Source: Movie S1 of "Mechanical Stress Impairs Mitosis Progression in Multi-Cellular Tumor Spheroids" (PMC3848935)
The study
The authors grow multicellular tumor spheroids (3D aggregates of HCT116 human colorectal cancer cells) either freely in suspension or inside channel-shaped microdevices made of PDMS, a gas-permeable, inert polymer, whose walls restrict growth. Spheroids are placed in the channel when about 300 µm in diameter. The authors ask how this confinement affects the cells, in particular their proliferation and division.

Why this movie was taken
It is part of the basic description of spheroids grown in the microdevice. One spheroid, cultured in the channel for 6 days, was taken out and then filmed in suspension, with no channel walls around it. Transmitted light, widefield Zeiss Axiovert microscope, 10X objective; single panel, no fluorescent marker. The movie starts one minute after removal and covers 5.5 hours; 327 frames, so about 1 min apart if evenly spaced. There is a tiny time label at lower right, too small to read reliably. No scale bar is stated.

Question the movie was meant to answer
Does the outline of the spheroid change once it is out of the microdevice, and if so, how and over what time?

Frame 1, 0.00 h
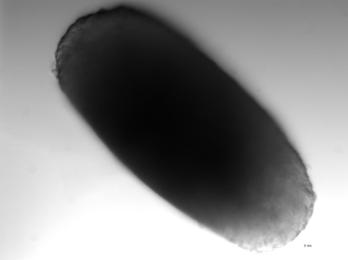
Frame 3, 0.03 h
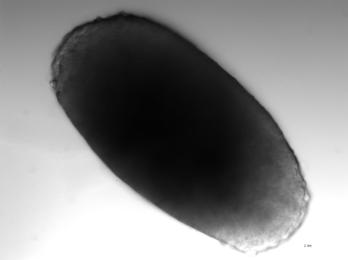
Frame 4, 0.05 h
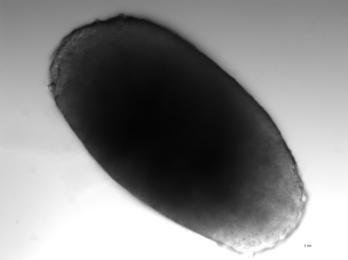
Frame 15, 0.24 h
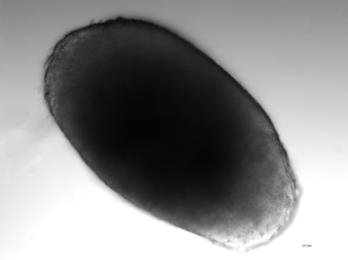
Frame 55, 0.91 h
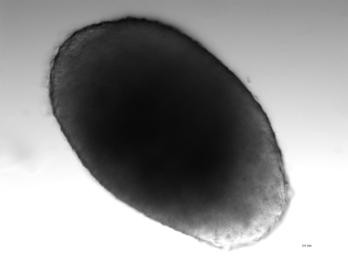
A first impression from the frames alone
Confined tissue springs open within minutes, then relaxes about an order of magnitude more slowly. The freed rod widens by about a tenth in two minutes. It goes from just over 2 to about 1.8 times as long as wide by 0.24 h, with a time constant near two minutes, and then creeps to about 1.65 by 0.91 h. Cell division and large-scale neighbour exchange are too slow for the first part. The tissue was therefore probably storing lateral compression against the PDMS after six days of growth, when one might expect cells to have flowed or divided that stress away. That stored stress could be what acts on proliferation and division in the channel. The minute before filming is missing, so the recoil is a lower bound.

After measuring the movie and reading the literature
Freed tumour rod springs wider, then slows
One rod of tumour cells taken out of a narrow channel widened by about a tenth within minutes and then much more slowly, probably because it had been squeezed; the source paper already reports and plots this in five spheroids.

A tumour spheroid that grew for six days between rigid walls becomes a rod. In this one movie of one spheroid, the freed rod widens from 136 px in frame 2 to 147 px in frame 6 and 151 px in frame 15, then creeps to 158 px by frame 55. Two relaxation times are needed, about 1.9 and about 27 minutes by the edge-gradient width; the slow one varies with the edge used. The first reader is right in kind but generous in amount: frame 1 is blurred, and from frame 2 the gain in two minutes is 5.7%, with a tenth reached after about 6 to 13 minutes.

The ends also approach each other, by 2.7% in four minutes, both by landmarks and by optical flow in the caps. Widening is largest at mid-body, where the paper finds cells most densely packed. The best reading is that the tissue was still squeezed and recoiled. That the stress is elastic is inferred; there is no side view, force measurement, fixed control or free rod handled alike.

Rolling is the main rival, and my test of it came out mixed. In Fig. 4B the confined body looks taller than wide, so rolling is possible. A simulated roll moves surface texture by 28 px, which is not seen, but it hardly moves texture from a middle slab, so the co-moving texture I measured does not exclude it. Simulated rolls that could be tracked do not reproduce the axial shortening, and that keeps recoil ahead, at about 75%.

None of this is new. The paper says confined spheroids 'immediately relaxed' on removal and infers mechanical stress. Fig. 2B shows this spheroid before and after release, Fig. 2C shows five of five spheroids rising fast and then slowly, and the caption says so. By eye the rod in the channel is about three times as long as wide, against two at the first frame, so much of the change precedes the movie. Cut HCT116 spheroids are also known to open within three minutes. Only the fitted times are added, from one object.

A two-step story does not cover the whole film. Widening almost stops at frames 59-68, restarts, peaks near frame 84 and decays over about 95 minutes, with about 13% more projected area. This follows an image shift and an exposure change, so it is only a lead. That the stored stress disturbs division is the authors' hypothesis and is untested here.

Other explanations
1. Rolling onto a broader face (about 15%, raised from 5%). For: the channel is 500 um deep and 300 um wide, and the section perpendicular to the channel floor in Fig. 4B looks taller than the parallel section is wide (by eye). Control run: a simulated roll of 30 degrees moves surface texture by 28 px, which the same flow measurement finds and which is absent here (cap mean 7.74 px vs outline centroid 8.72 px). But if the visible texture is a mid-focus slab, the simulated roll moves it by only about 0 px and frame-to-frame correlation is 0.91, close to the real 0.93-0.97, so co-moving texture does not exclude rolling; and the surface-texture case with a nearly round section (58 degrees) could not be tracked at all. Against: simulated rolls that could be tracked give axial strain of +0.001 to -0.007, not the measured -0.027; a roll is not expected to decelerate smoothly over an hour (inference).
2. Tilt of the long axis (under 5% as main cause): could give the 2.7% shortening, not the widening. Roll plus tilt is not excluded.
3. Focus: affects f1 to f2; widening continues from f2 with steady edge slope.
4. Osmotic or poroelastic swelling (about 20% as a contributor). The paper's caption says 'rapid swelling'. Length x width squared rises 10% f2-f6, but this is weak, because the section is probably not round. Swelling alone would not shorten the axis.
5. Surface tension or active cell flow: may drive the slow phase; not separable.
6. Growth or division: too slow for the first minutes, possible late.

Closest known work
Nearest: PMC3848935 (source, opened): same event, same fast-then-slow reading, same inference of stress, n=5. Left as new: only fitted time constants and a possible late restart in one spheroid.
PMC6488646 (passages opened): cut HCT116 spheroids open visibly within three minutes, modelled as growth-induced stored stress. Same cell line and minute scale; differs in a cut and no external walls.
PMC10045894 (passages opened): spheroids in micropipette chips show fast elastic then viscous regimes, with elastic retraction in tens of seconds; other cell lines, brief small loads.
PMC8726498 (passages opened): growth-stress model; active stress relaxation over minutes to hours.
PMC5993719 (term search only, no passage on release): confined spheroids, nuclei and division.

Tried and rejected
- Single exponential f2-f55: rejected (rms 0.97 vs 0.13 px).
- Frame 1 as baseline: rejected for blur.
- Threshold length before f59: biased by saturation; replaced by landmarks and flow.
- Flank and low-tip landmarks: off the object or drifting; integer tracking locks after about f15.
- My earlier claim that co-moving texture argues strongly against rolling: weakened by the simulated roll.
- Length x width squared as a volume: withdrawn as good evidence of swelling, since the section is probably taller than wide.
- Literature searches found mainly the source paper for this release curve.

